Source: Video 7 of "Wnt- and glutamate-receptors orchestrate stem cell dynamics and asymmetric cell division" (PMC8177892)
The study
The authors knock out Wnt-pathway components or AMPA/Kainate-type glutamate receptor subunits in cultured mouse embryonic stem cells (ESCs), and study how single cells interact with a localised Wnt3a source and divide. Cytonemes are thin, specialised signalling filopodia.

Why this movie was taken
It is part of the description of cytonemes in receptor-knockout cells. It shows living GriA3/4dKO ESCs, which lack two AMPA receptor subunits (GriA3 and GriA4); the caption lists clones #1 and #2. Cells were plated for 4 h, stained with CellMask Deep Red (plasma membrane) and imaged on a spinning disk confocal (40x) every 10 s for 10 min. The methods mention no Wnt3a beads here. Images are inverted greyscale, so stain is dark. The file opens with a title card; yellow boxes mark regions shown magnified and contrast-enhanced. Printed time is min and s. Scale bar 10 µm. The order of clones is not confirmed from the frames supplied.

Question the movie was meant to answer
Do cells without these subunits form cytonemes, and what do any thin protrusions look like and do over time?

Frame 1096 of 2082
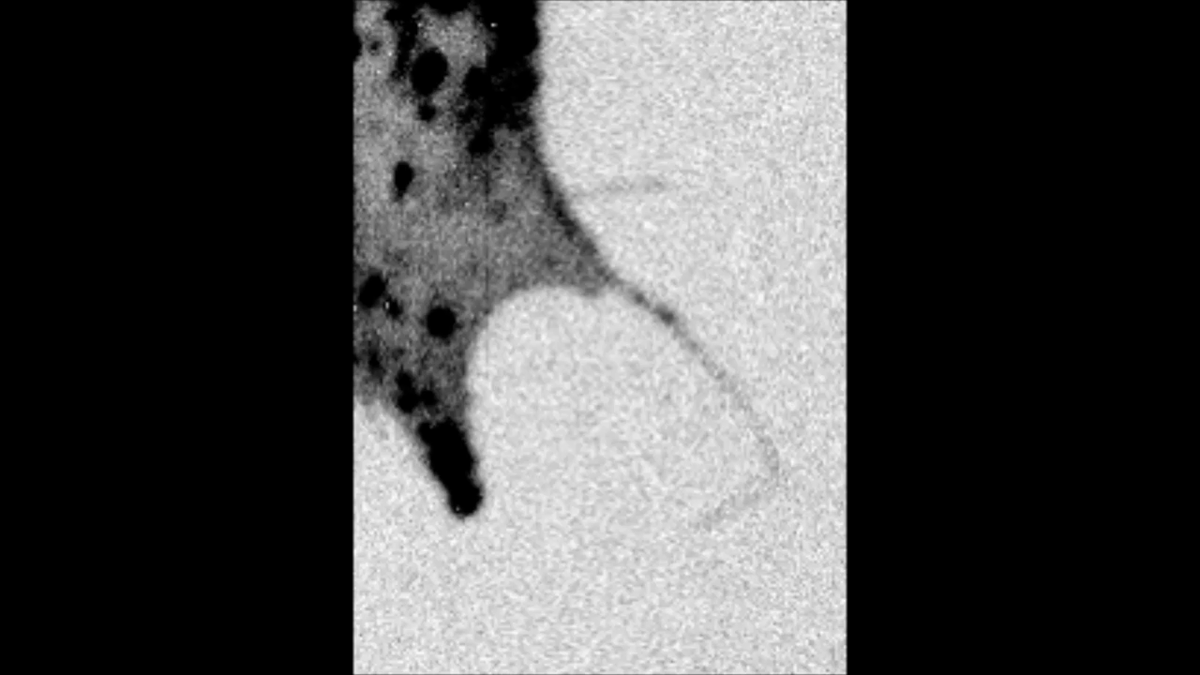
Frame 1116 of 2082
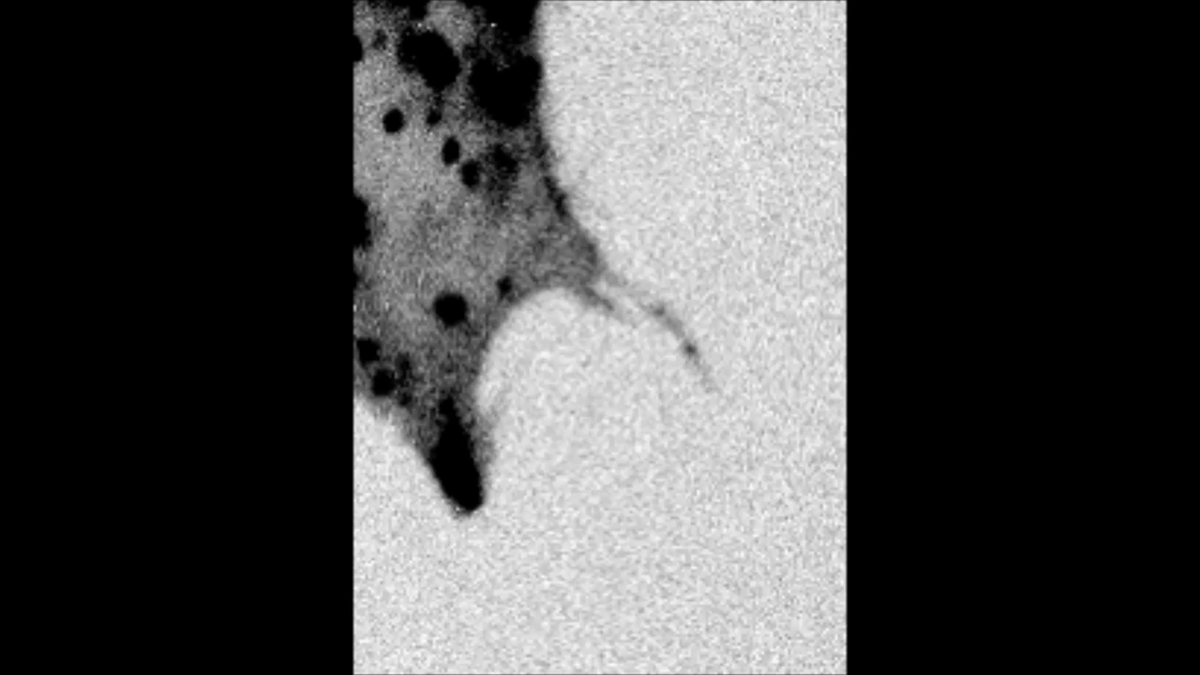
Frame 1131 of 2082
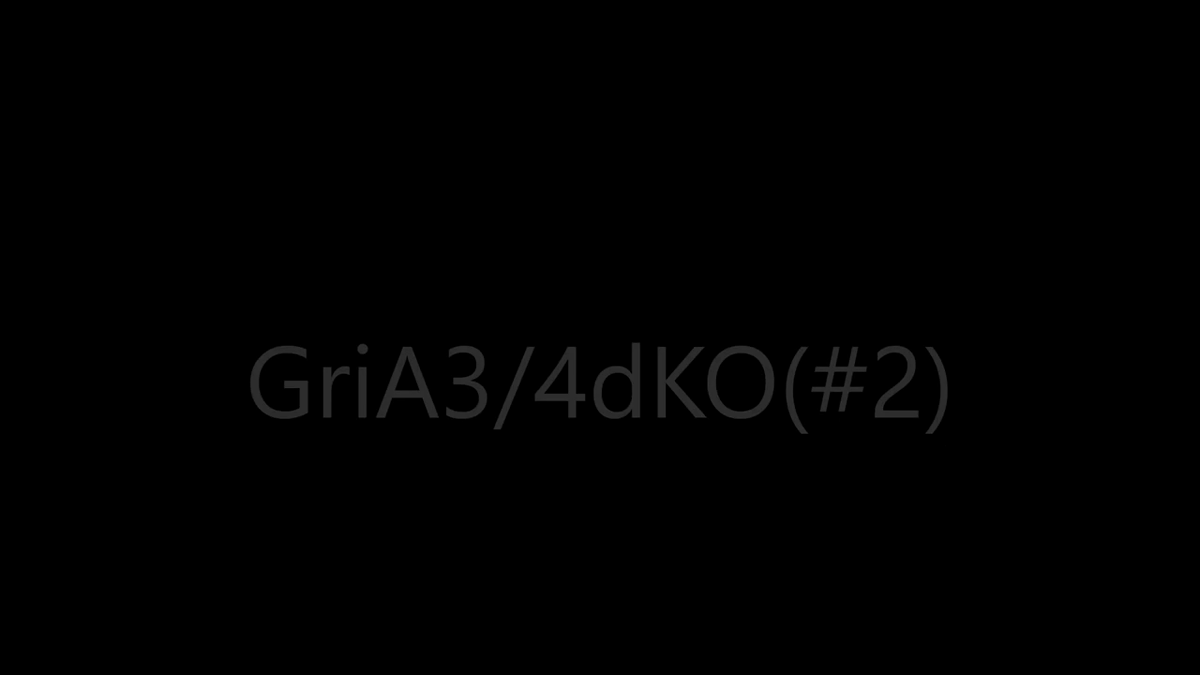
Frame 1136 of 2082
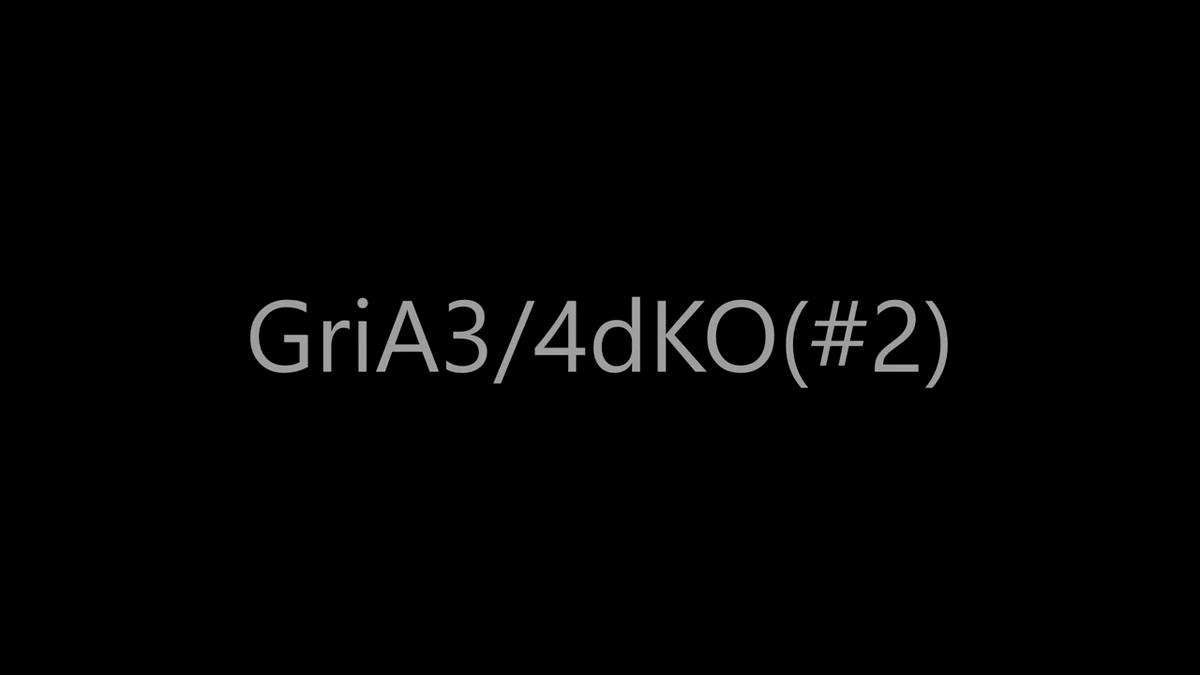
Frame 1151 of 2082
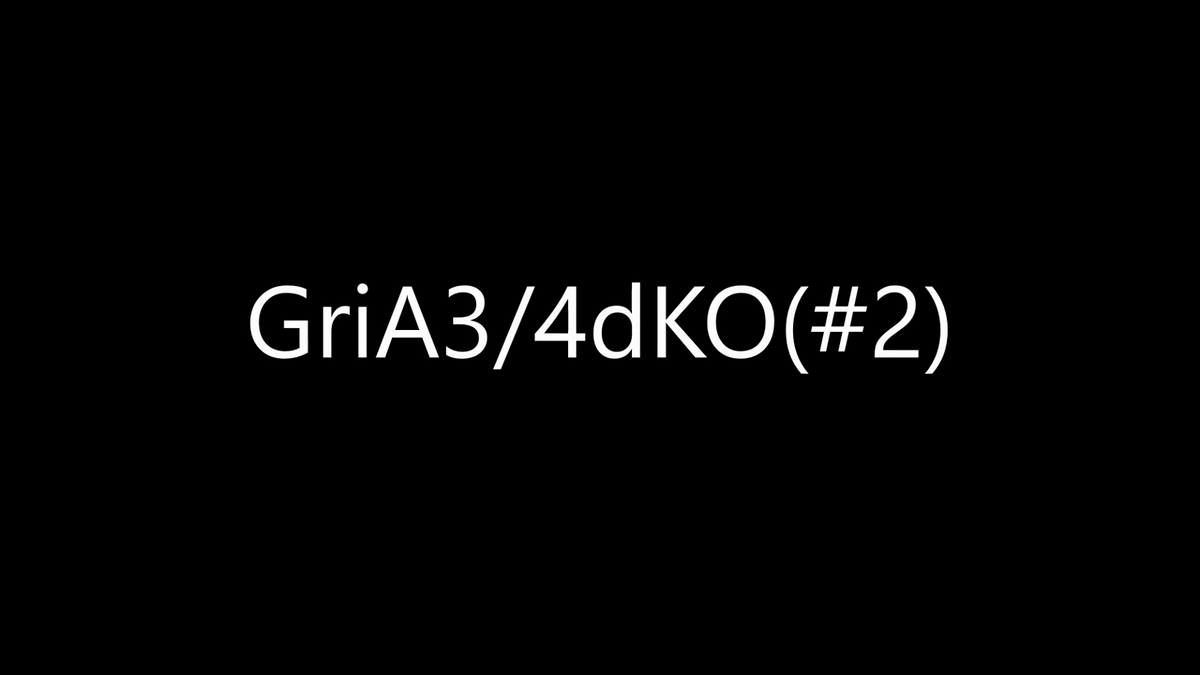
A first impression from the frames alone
Long threads in both clones appear to curl with the same handedness. Seen: following each thread outward from its base, the first clone #1 flank thread (frame 1019), its successor (frames 1078 and 1096) and both long clone #2 threads (frame 1668) all turn clockwise as displayed. The clone #1 shoulder thread at frame 252 may do the same, but it is too faint to be sure. Known: filopodial actin shafts can twist, and twisting makes filopodia sweep and bend. Inference: a chiral twist of the actin core could give a biased curl. Flow, contact with the substrate or chance could also explain so few threads. The notes treat bending and sweeping but not handedness.

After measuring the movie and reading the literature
Sharply bent stem-cell threads lean clockwise, unproven
Of 12 sharply bent threads scored on mouse embryonic stem cells, 10 turned clockwise on screen and 2 anticlockwise, but outside the movie that suggested the idea the count is only 6 to 1, so an inbuilt handedness is possible and not shown.

The test that matters most does not settle the claim. Outside the movie that suggested it, strong bends are 6 clockwise to 1 anticlockwise by thread (p=0.125), or 4 to 1 without two contested threads; by cell, 4 to 1 with one mixed (p=0.375). Rotation of the actin core, camera orientation and the effect of motor loss cannot be tested in these files.

What is seen is a set of long threads that bend as they lengthen and shorten. In clone #1 the main flank thread grows straight, hooks briefly the other way at 140 s, then stays clockwise for nearly three minutes, up to 114 degrees. Its successor reaches 104 degrees, and the faint shoulder thread also kinks clockwise: 3 of 3. In clone #2 the neck thread reaches 92 degrees clockwise, but a faint thread curls the opposite way, and the lower thread is weak and scored differently by eye and tracer. The first reader's 'all' is too strong.

Within clone #1, the flank thread swings to lower left while the shoulder thread on the other side swings up. Handedness is shared and screen direction is not, which argues against uniform flow in that one cell.

I scored 111 crops from six movies after random rotation and mirroring. Strong bends were 14 to 2 by panel and 10 to 2 by thread (p=0.039), falling to 8 to 2 (p=0.11) without contested threads; mild bends were 10 to 6. Automatic thread counts were 18 to 9, or 22 to 17 with a noisy Lrp6 knockout cell that itself leaned anticlockwise, 4 to 8. The one strong bend in GriK1/3 knockout was anticlockwise. My blinding was imperfect. Since one wild-type thread and two Lrp5 knockout cells show clockwise bends, such bends do not need loss of the AMPA subunits.

The mechanism is untested. Filopodia of many cells, mouse ESCs among them, are known to spin, with a bias of 51% to 9% over pooled cell types, and right-screw rotation turns neurites clockwise. A gripping, spinning thread could veer clockwise, by my geometry. Ordinary buckling with chance signs explains the same frames, and I rate that more likely (60% to 35%).

The source figures that show these threads, Fig 1, Fig 1 supplement 2, Fig 6 and Fig 6 supplement 1, measure number, length or frequency, not curl. What is left as new is a lean in a small sample, a possible case of a known kind.

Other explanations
1. Biased twist or spin of the actin core, turned into a CW curl by grip on the dish (about 35%). For: filopodia of several cell types rotate, mouse ESCs included; of 68 tips on glass or in collagen 51% turned counterclockwise seen from tip to cell and 9% clockwise (PMC8960877); right-screw growth-cone filopodia drive clockwise neurite turning (PMC5736583). By my geometry a right-handed spin rolling on a surface below veers CW seen from above (inference). Against: no actin label or depth, rotation not seen; the ESC handedness is not in the passages read; camera orientation is not stated in the Methods passage; the counts above.
2. Uniform flow or drift (about 3%). Against: in clone #1 near t24 the right flank thread turns SE to SW while the left shoulder thread turns NW to N: opposite screen directions, same handedness (1 of 1 cell where this could be compared). Local flow is not excluded.
3. Tracing or display artefact (about 2%). Against: strong bends are visible by eye in overview and magnified views. Mirroring would flip the absolute sign of everything; rotated crops keep handedness.

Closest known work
PMC8960877 (opened, passages), the nearest: same - filopodia rotate, buckle and coil, mouse ESCs included, with a handedness bias over its pooled cell types. Different - actin label and 3D tracking; in the passages read, no in-plane curl sign and no ESC handedness. Left as new: only a possible, unproven CW lean of in-plane bends of membrane-stained ESC threads.
PMC5736583 (opened, passages): same - right-screw filopodial rotation, clockwise-biased 2D curvature. Different - growth cones, neurites and Dictyostelium.
PMC7132109 (opened by word search only): same group's ESC cytonemes; no match for clockwise, rotat, bend, curl, chiral, handed or sweep.

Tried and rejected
Uniform flow: rejected in one cell. Raw per-frame counts (WT 38 v 4): rejected, since a thread is counted many times and some traces lay inside the cell. bKO and Lrp6KO #2 failed on first settings; rerun, bKO gave 3 thread groups and Lrp6KO #2 gave 34, mostly doubtful. Scoring was imperfectly blind: I had seen unflipped traces, one thread could recur in several panels, and I added the shoulder thread by hand, marked its kink as its base and recognised it. Panel 60 and panel 31 were left unscored as ambiguous. Grouping into separate threads was by judgement after unmasking. Not runnable here: rotation about the thread axis (no z), camera orientation, perturbation.

